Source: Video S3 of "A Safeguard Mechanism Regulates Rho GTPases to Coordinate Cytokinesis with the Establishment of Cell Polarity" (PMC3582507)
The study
The authors work with budding yeast (Saccharomyces cerevisiae) and ask what the previously uncharacterised bud-neck protein Gps1 does during cytokinesis and the setting up of the next polarity site, and how it relates to the Rho GTPases Rho1 and Cdc42. They compare wild-type cells with cells lacking the GPS1 gene (gps1Δ).

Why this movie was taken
It is part of the live-imaging description of gps1Δ cells around division. One representative gps1Δ cell is shown in three panels side by side. Left: phase contrast. Middle: GFP-Rho1, showing where the GTPase Rho1 is. Right: propidium iodide, a dye used as a cell death marker. In a related figure such cells also carry Myo1-3Cherry (myosin II of the actomyosin ring); whether any of that signal appears in the right panel here is not stated. The file has 40 frames of 180 by 60 pixels; the frame interval and scale are not given.

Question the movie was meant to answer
How do the shape and appearance of the mother and bud, the distribution of GFP-Rho1 and the propidium iodide signal behave over time in a gps1Δ cell?

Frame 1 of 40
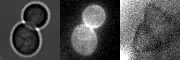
This gps1Δ yeast cell is in late cytokinesis: its bud, the smaller rounder body, has almost reached the mother's size, and GFP-Rho1 is concentrated across the neck between them, about 1.7 times as bright as in the mother. In budding yeast generally, an actomyosin ring constricts at this neck while the primary septum, mostly chitin, is laid down behind it, and glucan-rich secondary septa then thicken the wall on both sides. Rho1 supports this through formin-driven actin assembly, glucan synthase and the Pkc1 wall-integrity pathway. Afterwards Cdc42 sets up a new polarity site; haploid cells place it next to the old division site but not within it, where the GTPase-activating protein Rga1 and a Gps1-dependent pathway restrain Cdc42 (PMC7328677). Because turgor pushes hard on plasma membrane and wall, a poorly sealed division site could be fatal, so the experiment asks whether Rho1 stays there, and whether the cells survive, without Gps1.

For now both compartments look alive. Their phase-dark, evenly filled cytoplasm and smooth outlines indicate retained contents and turgor, and GFP-Rho1 also fills both bodies and marks their edges weakly. Propidium iodide, which enters only when the membrane fails and then brightens on nucleic acids, stains neither cell; they are darker than the surrounding medium. No myosin ring shows at the neck in that panel. If Myo1-3Cherry is recorded here, the ring has probably already closed, since an open ring is very bright in this study's other movies; cytoplasmic separation itself cannot be seen.

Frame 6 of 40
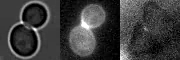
The division site is recruiting or retaining more Rho1, and the cell is probably beginning to repolarise there. Over the first few frames GFP-Rho1 lies as a band across the neck, drawn out along the bud's side. By frames 5 and 6 it has condensed into a much brighter patch, lopsided toward one edge of the neck and bright enough to saturate the display. Without Gps1, then, Rho1 can still concentrate here. Polarised secretion and Rho1 exchange factors acting at the neck are the likely source, serving septum building, a new polarity site at the neck edge, or both.

A faint, broad brightening at the neck in the right panel tightens into a distinct spot by frame 6. If Myo1-3Cherry is recorded here, a closing ring is a poor fit, because no brighter ring precedes the spot. Myo1 gathering at a new site fits better: in the study's other gps1Δ movie, the bright ring first vanishes, and a weaker Myo1 spot then appears at one neck edge together with returning Rho1. Bleed-through is unlikely to explain it alone, since the neck was already strongly GFP-bright in frames 1 and 2 with little signal here. It is not a dead cell's staining: both bodies remain unstained, smooth and phase-dark, so their membranes appear intact.

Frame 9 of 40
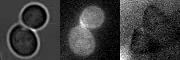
The gps1Δ cell is losing Rho1 from its division site while a small structure remains at the same neck edge. The intense GFP-Rho1 patch of frame 6 narrows toward that edge in frames 7 and 8, and by frame 9 only a weaker streak remains, mostly along the bud's side: the excess over the mother's own level has fallen at least fourfold, although the streak is still clearly brighter than either cell body. Meanwhile the boundary between the two bodies becomes more continuous in phase contrast, as expected if a septum now divides them, though cytoplasmic separation is still not proven.

The right-panel spot shifts to the same edge, holds its strength through frame 8 and weakens in frame 9 without disappearing. Its persistence while Rho1 falls argues against bleed-through. A shrinking ring would have been brighter earlier, so Myo1 at a newly chosen site is the better guess, provided that marker is recorded here. That would place the next polarity site at the old neck.

Rho1 can therefore arrive without Gps1 but does not stay strongly concentrated. In the study's wild-type movie the neck patch stays intense for about six frames after ring closure before it moves beside the old neck; frame intervals are not stated, so this cannot be timed against it. Both cells remain phase-dark and free of propidium iodide staining.

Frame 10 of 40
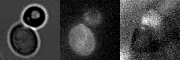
The bud has lysed within a single frame interval, while the mother survives. Its plasma membrane has failed: about half of the diffuse GFP-Rho1 has left the bud at once, and propidium iodide now stains it. The bud also shrinks slightly, as expected when turgor is lost and the stretched wall recoils. Its interior turns abruptly darker in phase contrast around a bright inclusion, perhaps a vacuole or a gap left by collapsing cytoplasm.

The mother keeps its GFP-Rho1 and excludes the dye. This is the best evidence so far that the two cytoplasms were already sealed from each other, so the failure came after separation, on the bud's side. The Rho1 streak along the bud's side of the neck disappears with the bud's contents, leaving the mother's neck end visible as a blunt point.

Propidium iodide is brightest at the bud edge near the neck, where the last Rho1 streak lay. That may mark the breach, or simply nucleic acid there. Two causes are plausible and may combine: a weak wall left as Rho1 declined, giving way under turgor, or renewed polarised activity within the neck, hinted at by the right-panel spot that is still there, disturbing a thin septum. In the study's GFP-Cdc42 movie of a gps1Δ cell, the bud dies with the same phase change a few frames after Cdc42 and Myo1 return to the neck. One movie each cannot prove either cause.

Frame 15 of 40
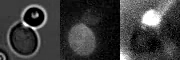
The lysed bud is now emptying and loading with dye, showing that the membrane breach has not resealed. Its residual GFP-Rho1 fades to a faint, nearly steady remainder by about frames 14 and 15, probably by leakage, although proteolysis or GFP quenching could contribute. Propidium iodide builds up more slowly than the abrupt collapse, as expected when dye keeps entering and binding RNA and DNA. It brightens first on the side near the neck and then spreads across the bud, filling most of it by frames 14 and 15. This is compatible with a breach near the division site, though a nucleus lying there could give the same pattern. The pale inclusion condenses to a crescent, probably as a remnant vacuole or cytoplasmic gap reshapes.

The mother still excludes dye and retains diffuse GFP-Rho1, so its side of the septum is holding. Its neck end keeps a blunt point, and Rho1 begins to gather there slightly: that end is about 1.2 times as bright as the mother's interior by frames 14 and 15, against about 0.9 on other parts of the rim. From frame 12 a phase-bright point marks the same neck edge and grows. The right-panel spot there dims in frames 11 to 13 beside the brightening bud, then is detectable again. No outlined bud is visible, but early repolarisation at the old neck would fit all three signs better than septum debris alone.

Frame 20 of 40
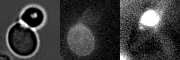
The surviving mother is probably repolarising at the old division site. GFP-Rho1 at its neck end rises from about 1.25 to 1.4 times the mother's interior between frames 15 and 20, while the rest of its rim stays near 1, and a faint haze begins to extend from that end beside the dead bud. The mother's overall Rho1 signal dims, partly by bleaching, so this is a relative gain at the neck.

A spot in the right panel strengthens steadily at that same edge and is distinct by frames 19 and 20. A spot stood in nearly the same place before the bud lysed, so material leaked from the dead bud is a weak explanation. Myo1-3Cherry, if recorded here, assembling at a new bud neck is the more likely one. That site lies within or right against the old neck, normally avoided.

The phase-bright wedge at this edge roughly doubles in area while the lysed bud keeps its size and stays attached. A small outgrowth pushing out of the focal plane could produce it, although splitting of the septum by chitinase and glucanases, or extra wall, could look similar. The mother still excludes propidium iodide. The bud's dye signal is saturated, so further uptake cannot be judged.

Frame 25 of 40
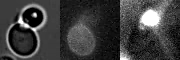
The surviving mother is now probably putting out a small bud at the old division site. Around frame 22 a small phase-dark feature becomes clear just outside the bright wedge at the neck edge, and it enlarges through frame 25. GFP-Rho1 at the mother's neck end reaches its post-lysis peak in the same frames, about 1.5 times the interior at frames 22 to 24, and a haze runs on from it along that side of the dead bud. Rho1 gathering where growth begins is what bud emergence requires, and an outgrowth partly out of focus would give an unresolved outline. Extruded bud material or a splitting septum could make a dark feature, but would not explain the mother's own Rho1 gathering there.

A pale notch also becomes visible in the dead bud's margin beside the neck, where its contents may be pulled back from the wall or pressed by the outgrowth.

The right-panel spot stays at that edge, is strongest around frame 23 and then weakens. Its fixed place at the base of the suspected bud favours Myo1 at a new neck, if that marker is recorded, over drifting stained debris. The mother still excludes propidium iodide and keeps its size: it is alive and still polarised toward the old neck.

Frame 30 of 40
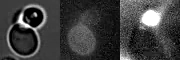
The surviving mother is very probably growing a new bud at, or within, the old division site. The phase-dark feature outside the bright wedge more than doubles in area from frame 25 to frame 30 and extends along the dead bud's flank. A faint GFP-Rho1 haze, continuous with the mother's neck end, reaches over the same flank and has a hint of a rounded outline in frame 28. That haze is clearly stronger than the dead bud's far side, so it is not just what remains in the dead bud, which cannot power such growth itself. The outgrowth could lie partly behind or over the bud, out of focus.

Rho1 at the mother's neck end relaxes from about 1.4 to 1.25 times the interior and shows no bright tip, as might happen when Rho1 moves from the neck into an out-of-focus bud, although the frames cannot show that transfer. If it is a bud, Cdc42 has presumably polarised where it is normally excluded, which would fit loss of a Gps1-dependent restraint; no Cdc42 signal is recorded here. The right-panel spot persists but weakens, so Myo1 at a new neck is likely rather than proven.

The bud's pale marginal notch lengthens, perhaps as its dead contents retract or are pressed. The mother still excludes propidium iodide.

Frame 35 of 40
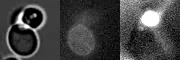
The mother is still probably building a bud out of the old division site, slowly and partly out of the focal plane. The phase-dark crescent along the dead bud's flank broadens and reaches farther from the neck until about frame 33, then levels off, while a grey patch gradually interrupts the bright band at the mother's neck end, clearest in frames 34 and 35. That patch could be a new neck with mother cytoplasm passing through it, though remodelled septum could look similar. The bright wedge between crescent and dead bud grows a little with them and is probably the phase halo of the same out-of-focus body.

GFP-Rho1 agrees but is weak: its haze still extends from the mother's neck end over the dead bud's near flank, stronger there than on the bud's far side, without a bright tip or neck ring. The right-panel spot remains faint and fluctuating at its fixed place, so Myo1 at a new neck stays likely but unproven.

The dead bud's marginal notch thins to a thread and spot, so its contents keep rearranging passively rather than steadily retracting. The mother still excludes propidium iodide; whatever it is doing at the old neck has not breached its membrane.

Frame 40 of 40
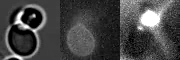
The surviving mother remains polarised toward the old division site, with a probable new neck there becoming clearer. The right-panel spot strengthens steadily, roughly doubling in contrast from frame 35 to frame 40, at the place it has occupied since before the bud lysed and beside the grey patch that may be the new neck. Such persistence at the mother's neck edge makes leaked debris unlikely and favours Myo1-3Cherry, if recorded here, maturing into a ring at the base of a bud.

The mother's GFP-Rho1 changes little: its neck end stays about 1.2 to 1.3 times as bright as the interior, continuous with the haze beside the dead bud. The blunt point seen at frame 40 is a shape that end showed for much of the time after lysis, and it varies between neighbouring frames, so it is not a new step. The dark crescent hardly grows here. Expansion may have slowed, or it may continue out of the focal plane.

The dead bud's inner thread fades as its contents settle. The mother still excludes propidium iodide, so the movie ends with a lysed bud, a living mother, and probable rebudding at the old site, where Cdc42 is normally restrained. In the study's wild-type movie the new Rho1 and Myo1 site instead forms beside the old neck and both cells stay intact, which fits a Gps1 effect, though single cells cannot establish it.

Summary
Budding yeast divide by closing an actomyosin ring and building a septum at the neck. In general, Rho1 supports this through actin assembly and glucan synthesis, so that both new walls withstand turgor. In this gps1Δ cell, GFP-Rho1 spanned the neck at frame 1 with no myosin ring visible, condensed into a bright patch at one neck edge by frame 6, and shrank to a streak by frame 9. A right-panel spot, probably Myo1-3Cherry at a new polarity site, appeared at that edge by frame 6. At frame 10 the bud lysed: it lost about half its diffuse GFP-Rho1 at once, shrank slightly and admitted propidium iodide, which filled most of it by frames 14–15. The mother kept its contents and excluded dye, so the two cytoplasms had probably already separated. Rho1 then regathered modestly at the mother's neck end, peaking at about 1.5 times its interior in frames 22–24, as a phase-dark outgrowth appeared there. The outgrowth broadened to about frame 33 with a faint Rho1 haze, and the spot strengthened to frame 40. The mother therefore probably rebudded at the old site, where Cdc42 is normally restrained partly through Gps1 (PMC7328677). The frame interval is unknown.

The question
The movie answers the descriptive question clearly for the bud and partly for the mother. Without Gps1, Rho1 reaches the neck (frames 1–8) but weakens there by frame 9, immediately before the bud collapses and takes up propidium iodide (frames 10–15). The mother stays dye-free to frame 40; its diffuse Rho1 dims, probably partly by bleaching, while its neck end is relatively enriched from about frame 14. Rebudding at the old neck is probable, though no bud is resolved in focus. In the study's wild-type movie, Rho1 stays intense at the neck for about six frames after ring closure, then moves with Myo1 beside the old neck, and both cells survive. This movie alone cannot show that Rho1 loss is premature, what caused lysis, or that Cdc42 was active. Those need timed comparison of many wild-type and mutant divisions.

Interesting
First, the spot and the Rho1 patch occupied one neck edge before the bud died, so repolarisation at the old neck may have preceded lysis rather than followed it. In the study's GFP-Cdc42 movie of a gps1Δ cell, Cdc42 and Myo1 likewise return to the neck a few frames before the bud dies. Premature Cdc42 activity could disturb the unfinished septum; confidence is moderate for the order, low for the cause. Lowering Cdc42 or Cla4 activity after ring closure in gps1Δ cells and scoring lysis would test it.

Second, only the bud died. In other work, Ace2 acts in daughter nuclei to switch on septum-digesting enzymes (PMC6181423), so digestion from the bud's side might breach a thin wall. I am unsure, with one cell. Scoring which partner lyses in gps1Δ and gps1Δ ace2Δ cells, with and without sorbitol to relieve turgor, would help.

Third, dye was first brightest near the neck, where Rho1 had been lopsided. Uneven wall there could have failed, or the nucleus may simply lie there. Three-dimensional imaging of Rho1, Myo1 and wall dyes, followed by electron microscopy, could locate the breach.

